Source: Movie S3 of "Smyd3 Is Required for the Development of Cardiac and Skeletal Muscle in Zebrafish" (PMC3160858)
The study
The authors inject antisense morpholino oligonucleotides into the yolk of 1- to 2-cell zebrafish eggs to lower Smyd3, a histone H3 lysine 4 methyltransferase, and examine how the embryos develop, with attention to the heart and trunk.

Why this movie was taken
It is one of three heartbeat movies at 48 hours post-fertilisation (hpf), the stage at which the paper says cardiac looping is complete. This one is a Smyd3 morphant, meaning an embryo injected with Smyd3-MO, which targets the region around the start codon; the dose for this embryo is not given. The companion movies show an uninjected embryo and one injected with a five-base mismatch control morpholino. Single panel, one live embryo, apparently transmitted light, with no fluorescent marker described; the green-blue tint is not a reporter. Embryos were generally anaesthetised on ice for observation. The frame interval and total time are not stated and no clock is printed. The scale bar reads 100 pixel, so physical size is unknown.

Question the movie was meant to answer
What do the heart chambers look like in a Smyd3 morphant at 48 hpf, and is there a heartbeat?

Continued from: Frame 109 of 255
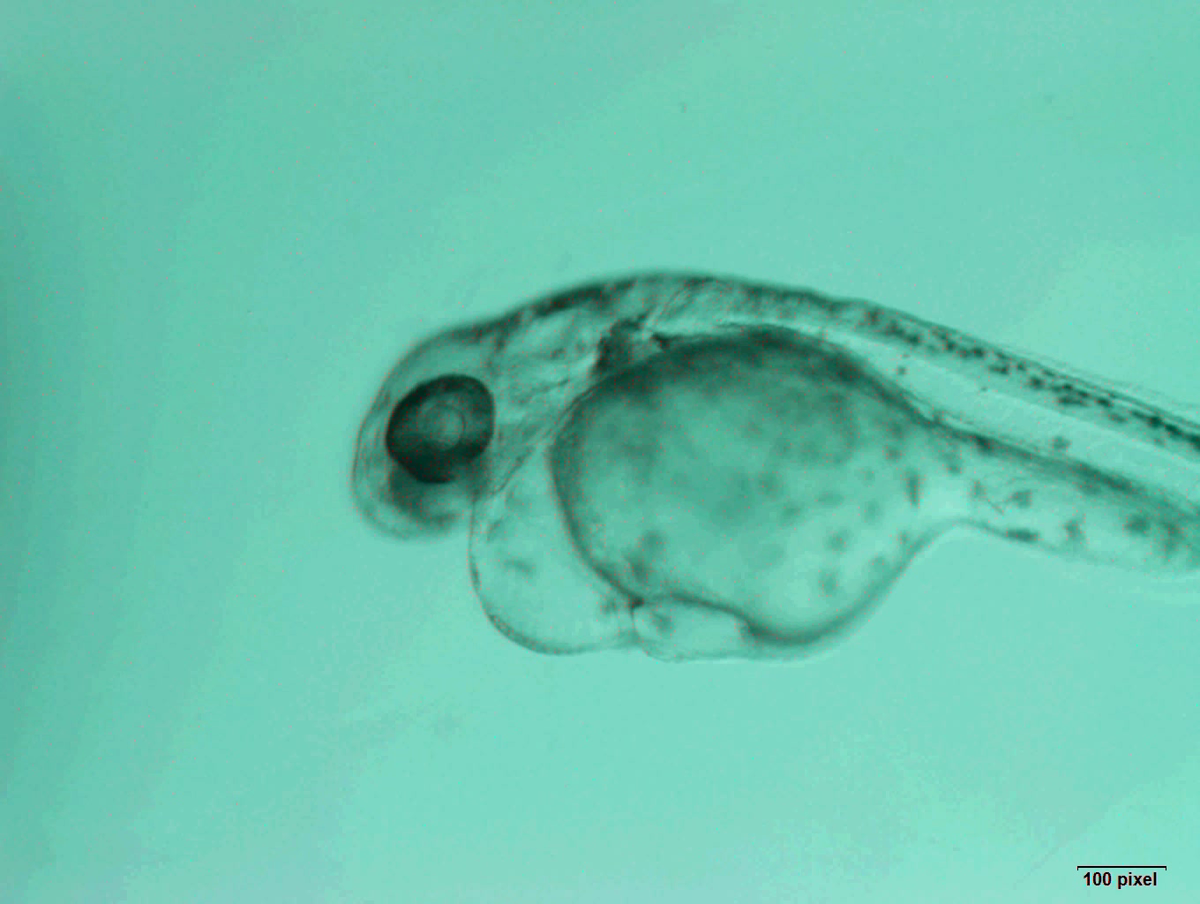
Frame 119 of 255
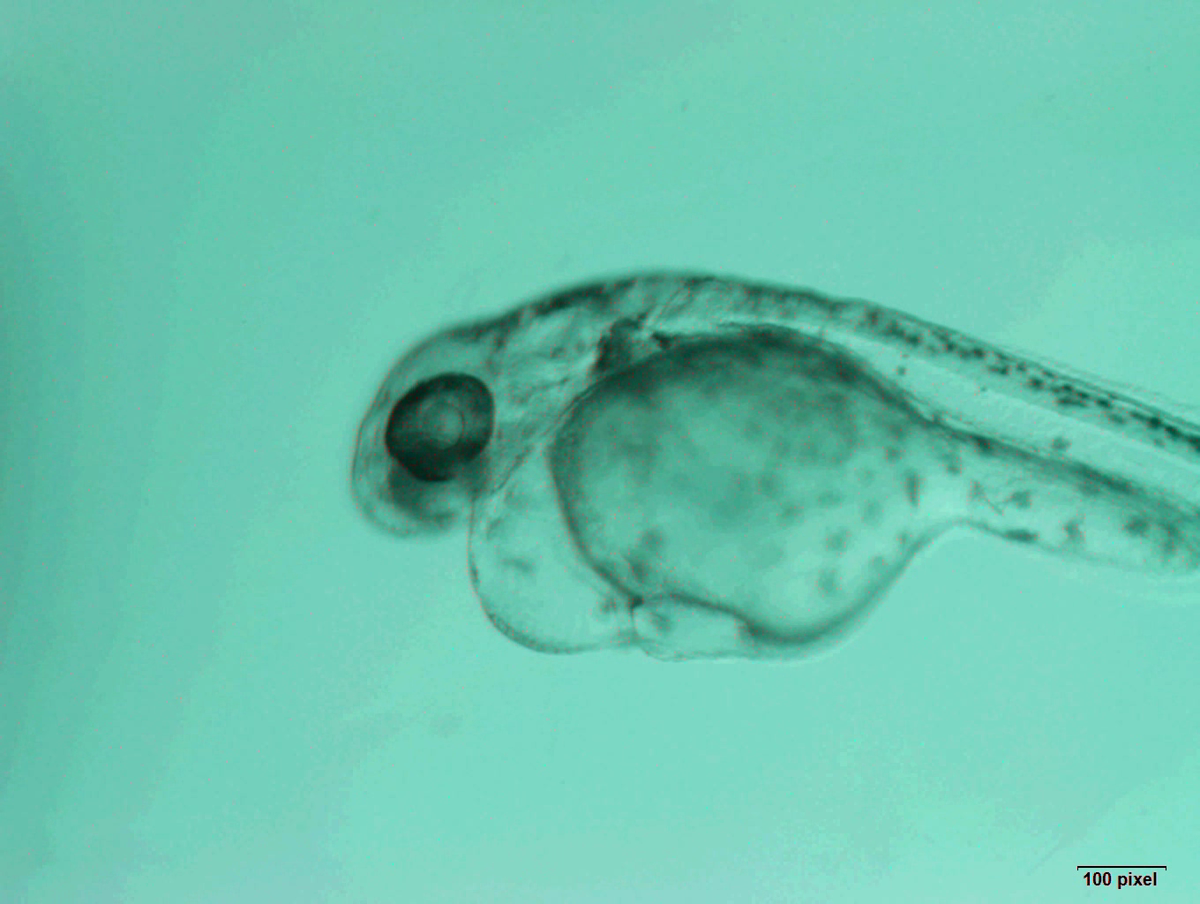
The morphant heart finishes its fifth contraction and begins to refill. The tube is at its narrowest at about frames 110-112, with the outer wall close against the yolk, and the wall then moves outward through frame 119 without yet reaching its filled position. Relaxation is slower than contraction, as expected when the wall is re-expanded by venous return and elastic recoil rather than by muscle force.

The tissue nearest the head is still moving after the middle of the tube has reached its narrowest point. It could be the ventricular end contracting after the atrial end, or a passive segment being pulled toward the venous pole and springing back. The two cannot be told apart here, because no clear boundary divides the tube into chambers.

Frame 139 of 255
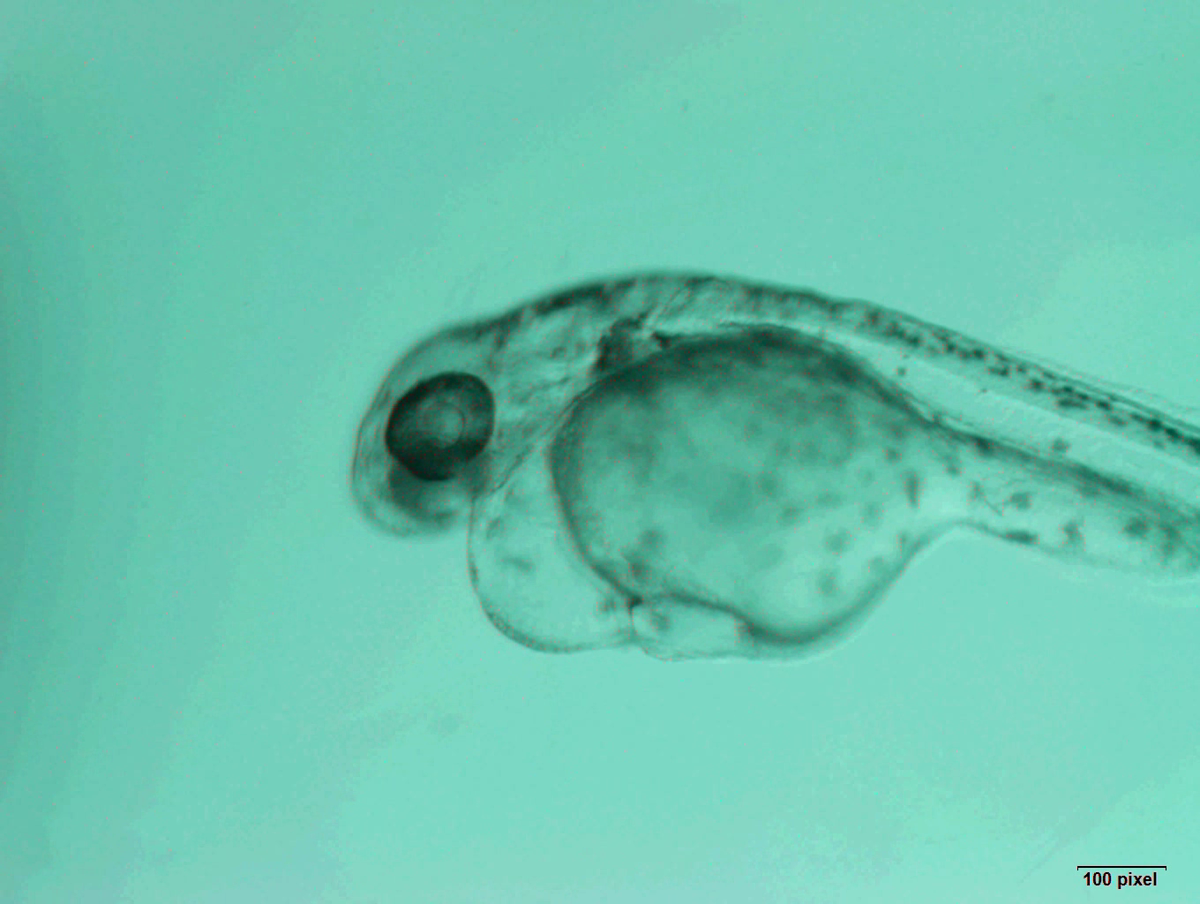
The morphant heart refills and then contracts a sixth time. The outer wall reaches its filled position by about frame 125, stays there briefly, and is pulled sharply toward the yolk from about frame 134; at frame 139 the tube is still narrow.

The relaxed phase makes the anatomy easier to judge: the beating tissue is one long, thin tube laid along the front of the yolk, with a small cluster of moving tissue at its head end, and I find no two rounded chambers side by side. Lack of beating would not explain that shape even in a silent heart, since arrested *tnnt2a* mutants still form an atrium and a ventricle (PMC6918781). Probably the tube failed to loop and expand, or the swollen sac has stretched it thin. Chambers out of focus or with too little contrast remain possible.

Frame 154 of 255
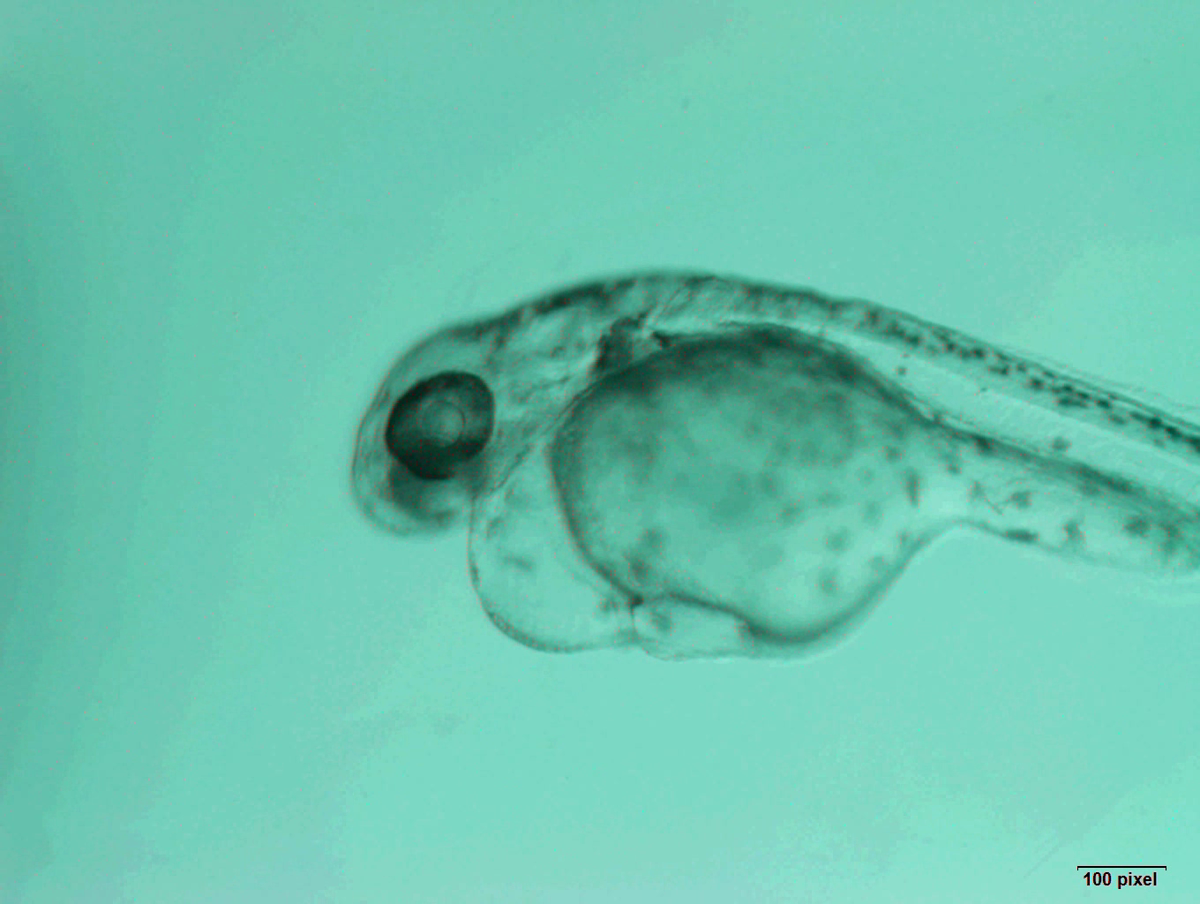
The morphant heart relaxes and refills after its sixth contraction. The outer wall starts close to the yolk, moves gradually outward, and is back in its filled position by about frame 150, where it stays to the end of the stretch. The faint border becomes clearer as it separates from the yolk edge, so this change is filling.

The trunk shows no contraction: its outline and the melanophores along the back and yolk extension move no more than slight drift. That stillness says little about Smyd3 and skeletal muscle, because an embryo chilled for observation would be expected to lie quiet, and in other work zebrafish have largely stopped spontaneous coiling by 48 hpf. The heart beats on while the body is still, as it should, because its rhythm comes from its own pacemaker and needs no motor nerves. I cannot follow blood cells in the trunk vessels, so the movie does not show how much blood each beat delivers.

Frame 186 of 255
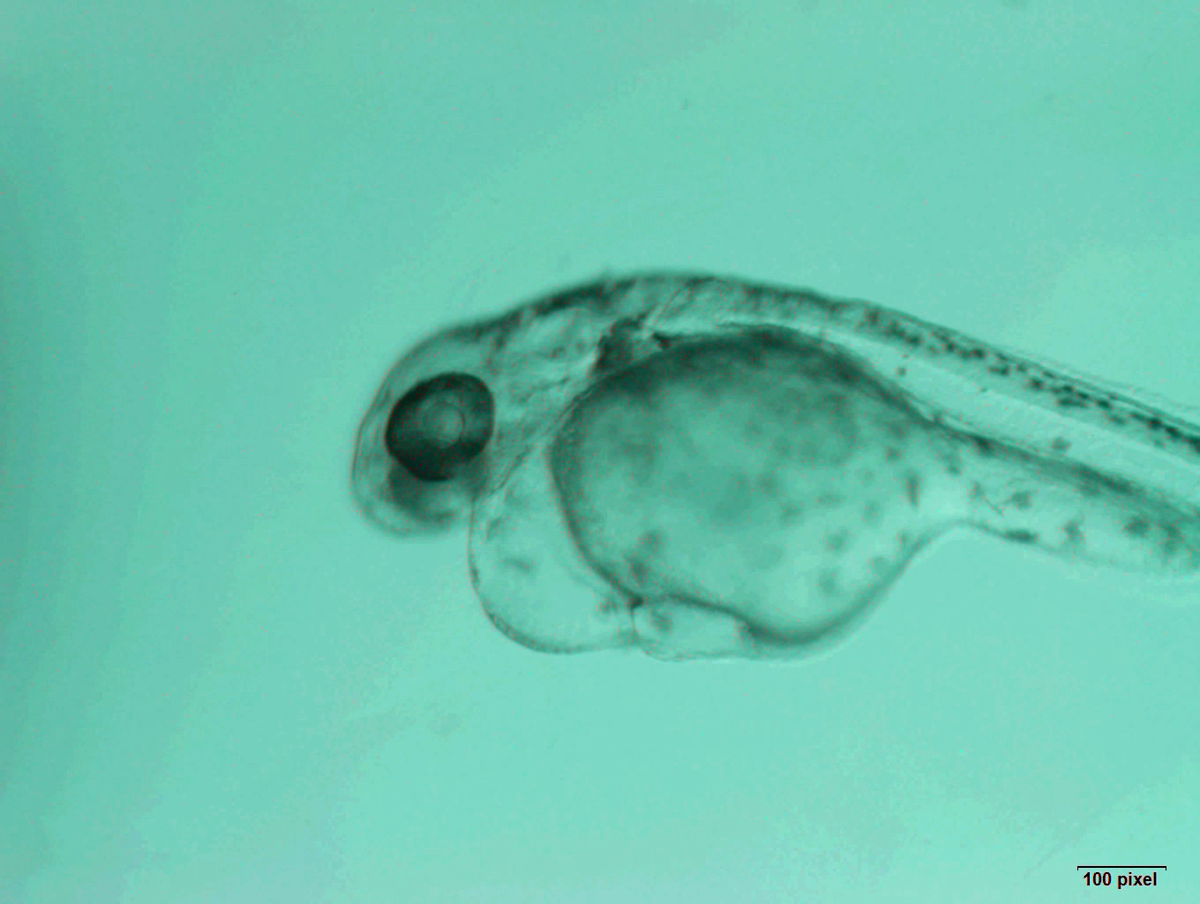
The morphant heart completes a seventh beat. The wall is relaxed at first, is pulled toward the yolk around frames 161-166, refills by about frame 178, and remains in its filled position at frame 186. The gap since the sixth contraction is about 28 frames, slightly longer than before but within the small beat-to-beat variation seen so far, so there is no dropped beat.

The wave again starts at the venous end and reaches the head end last. The underside of the yolk is drawn inward with it, whereas the eye and trunk show only unrelated drift. The force is therefore coming from the heart itself, and its inflow end seems firmly anchored to the yolk. An anchor at one end and a stretched attachment under the head at the other could hold the tube straight and resist looping, but that is a guess.

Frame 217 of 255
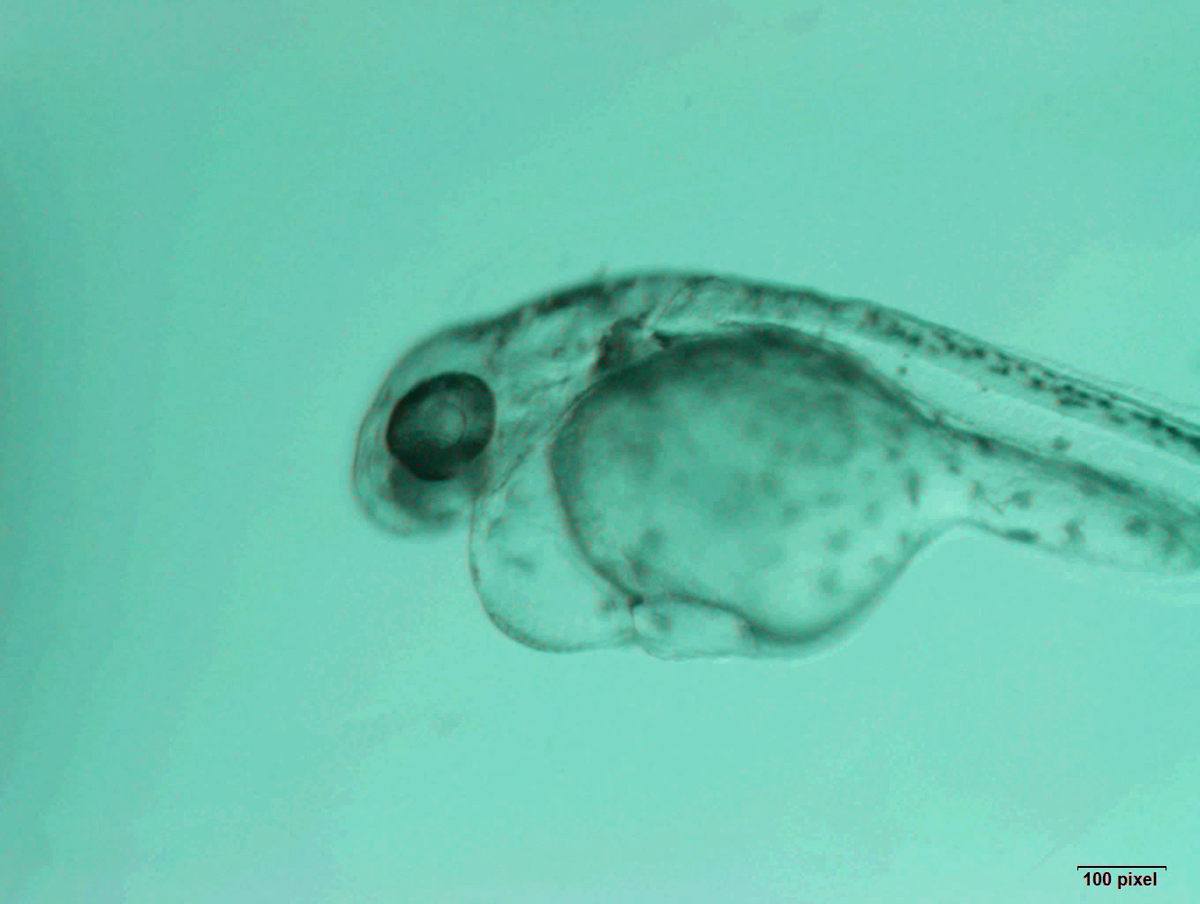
The morphant heart contracts twice in this stretch. One contraction centres on about frame 190, with full refilling by about frame 205. The next begins at about frame 213, and the tube is still narrowing at frame 217. The spacing stays near 26-27 frames.

In a working zebrafish heart, excitation starts at the venous pole, sweeps the atrium, pauses at the atrioventricular canal and then fires the ventricle. The first part of that pattern is visible: the venous end leads, the middle of the tube follows about two to three frames later, and the tissue nearest the head moves last, in this beat about four frames after the venous end. The pause is not resolved, and I see no separate, fully formed ventricular beat. The pacemaker and conduction along the tube thus work; what looks defective is the heart's shape, and probably how much blood such a thin tube can move.

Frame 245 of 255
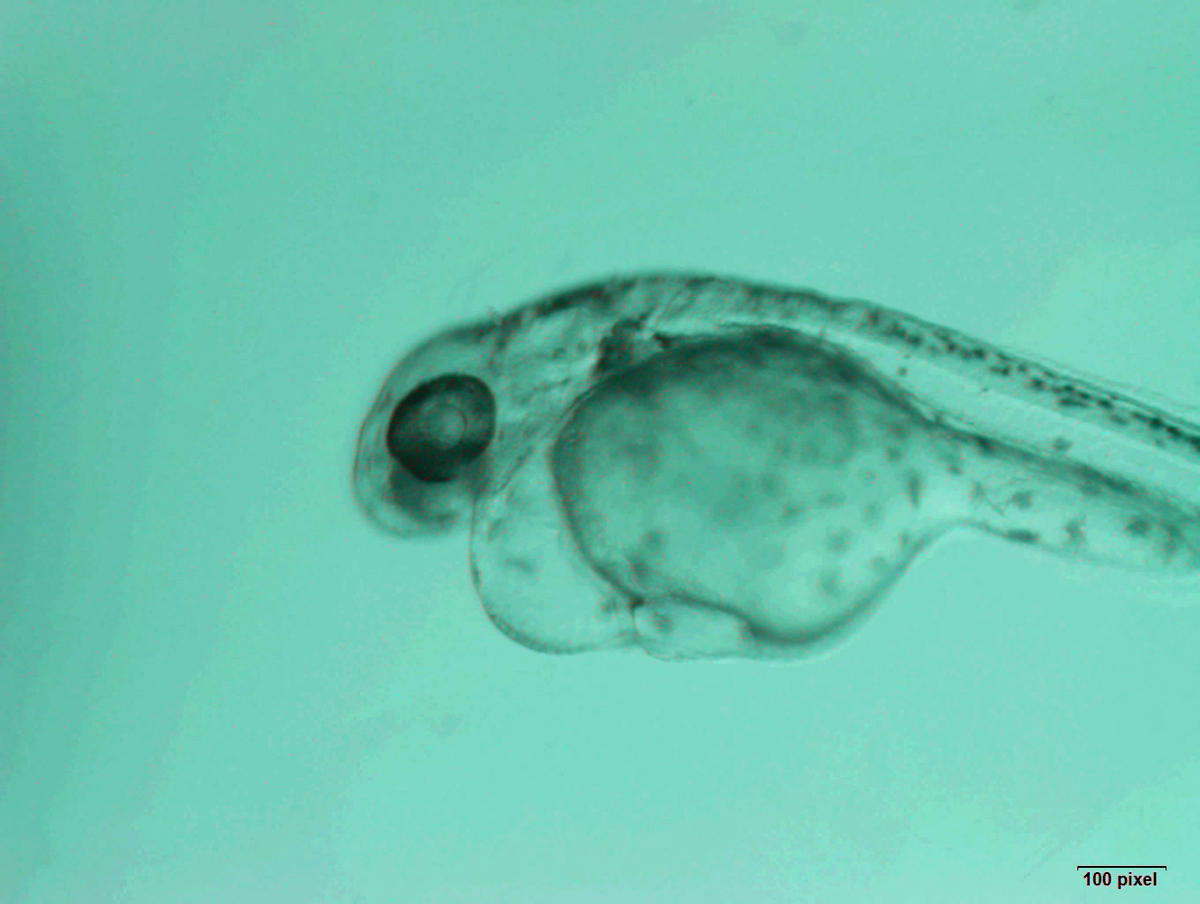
The morphant heart finishes its ninth contraction, refills, and contracts a tenth time. The outer wall is closest to the yolk just after frame 217, stands clear again by about frame 232, and is drawn in once more from about frame 239, so the tube is narrow again at frame 245. The interval is about 25 frames, no longer than earlier in the movie, so the rhythm has not run down.

The head settles very slightly near the end, but the wall had already moved in and out several times while the head was still, so drift does not explain the beat. The oedema does not change from beat to beat, as expected of fluid that accumulates over hours. The movie shows that this heart is excitable and shortens, so failed excitation and complete sarcomere failure are ruled out. It leaves open whether each beat ejects enough blood, and it cannot exclude chilling or morpholino toxicity as contributors.

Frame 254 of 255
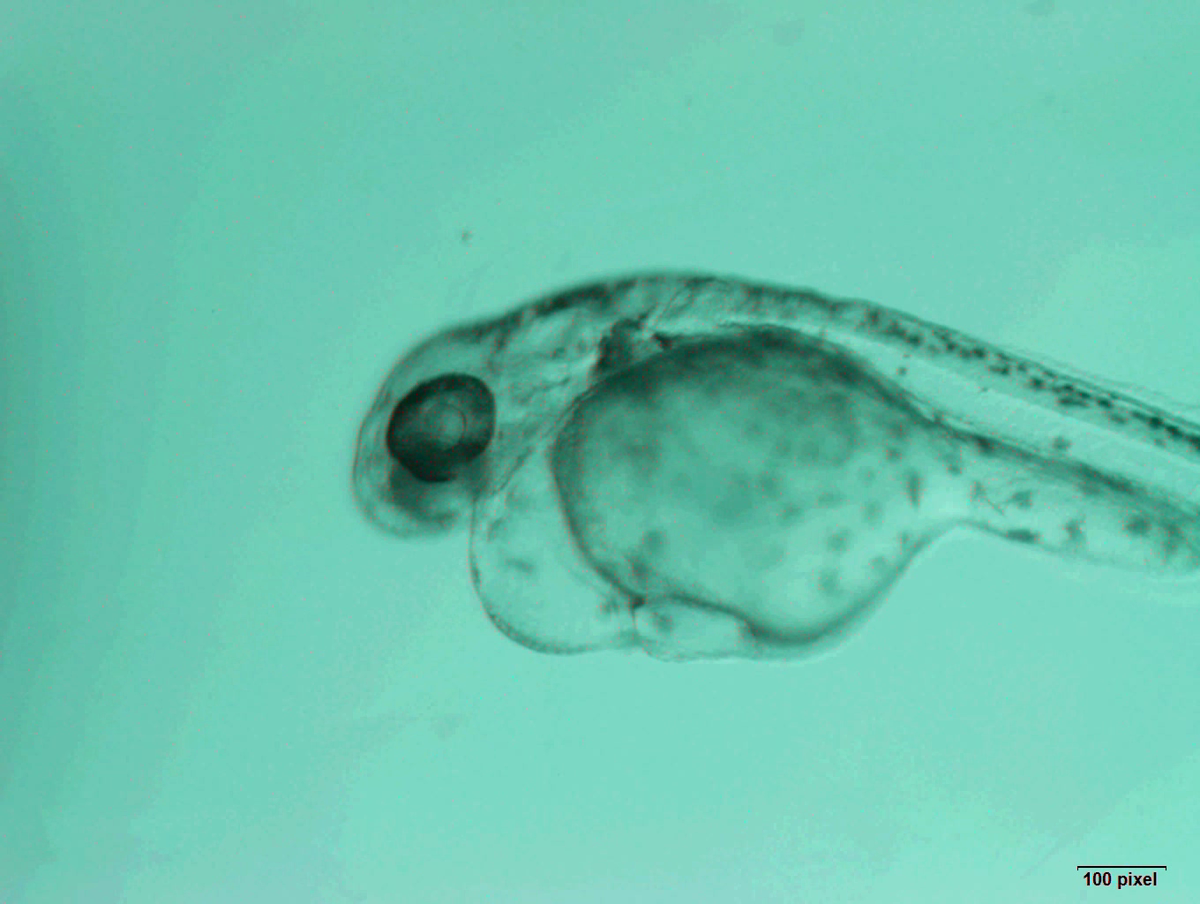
The morphant heart ends the movie refilling after its tenth contraction. The outer wall is close to the yolk at the start of this stretch, moves outward, and by frame 254 is approaching its filled position again. The patch at the ventral rear corner of the sac keeps nearly the same darkness throughout and is not the source of the beat.

Across the movie the contractions have come every 25-28 frames, each starting at the venous end and passing toward the head, in a thin tube with no visible looped chambers and inside a persistently swollen sac. Beating thus survives in this morphant while heart form does not look normal. That pattern fits a defect in looping, chamber growth or the space the heart grows in better than a loss of contractility. Attributing it to Smyd3 loss needs many embryos, the mismatch control and, ideally, mRNA rescue.

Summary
In a 48 hpf zebrafish, venous blood should enter the atrium, cross the atrioventricular canal and leave through the ventricle, with excitation following the same path. This Smyd3 morphant has formed a head, a pigmented eye and a trunk with melanophores, so development has not stopped altogether. Its pericardial cavity is already swollen with clear fluid at frame 1 and remains so to frame 254. The heart is a thin, elongated tube laid along the front of the yolk, and it beats throughout. Ten contractions are visible, centred on about frames 4, 29, 55, 82, 109, 135, 163, 190, 216 and 241, or one every 25-28 frames. In each, the outer wall is drawn toward the yolk within a few frames, narrowing the visible gap by roughly a quarter to a third, and eases out again over about a dozen. Movement starts at the venous end and reaches the head end about three to five frames later. The underside of the yolk is tugged slightly with every beat. Oedema and weak pumping can reinforce each other, but the movie starts too late to show which came first. No clock or frame interval is given, so frame numbers are the only times available.

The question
The movie answers both parts. There is a heartbeat: it is regular, it repeats at similar depth, and it travels from the venous end toward the head, so the pacemaker, conduction along the tube and sarcomere shortening all work. The chambers look abnormal: no frame shows two rounded, looped chambers, and the beating tissue is long and narrow, roughly 2.2 times as long as wide, whereas in the two companion controls it is a more compact patch, about 1.5 times as long as wide. A stretched, unlooped heart is the likeliest reading, though chambers out of focus or with too little contrast are possible. The morphant takes about 26 frames per beat against about 17 in both controls, so its heart is probably about a third slower, if all three movies were recorded at the same rate and temperature. A rate in beats per minute, the stroke volume and blood flow cannot be measured. In other work smyd3 morphants also had pericardial oedema and impaired circulation (PMC8157265), which this movie fits. Chilling or morpholino toxicity could contribute, and one embryo cannot assign the defect to Smyd3 loss.

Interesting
1. A small cluster of tissue at the head end of the tube moves last in every beat. It could be a small ventricle contracting after the atrium, or a passive segment pulled and released. I am confident of the order, not of the cause. Fast imaging of a *myl7*:GFP morphant at controlled temperature, with calcium imaging, would show whether that segment is excited and shortens itself.

2. A second clear pocket lies beneath the yolk and persists throughout. It could be oedema spreading from poor circulation, or a wider fault in water balance or in the epithelium. The pocket is clear; its cause is uncertain. Imaging from 24 hpf would show whether swelling precedes the abnormal heart shape and slow beat, and raising the osmolarity of the medium would test whether relieving the oedema restores both.

3. A regular beat need not mean circulation. No obvious blood pool marks the venous end, so blood may be moving on, scarce, held elsewhere or invisible here. My confidence is low. A *gata1* erythrocyte reporter would show whether this thin tube drives flow.

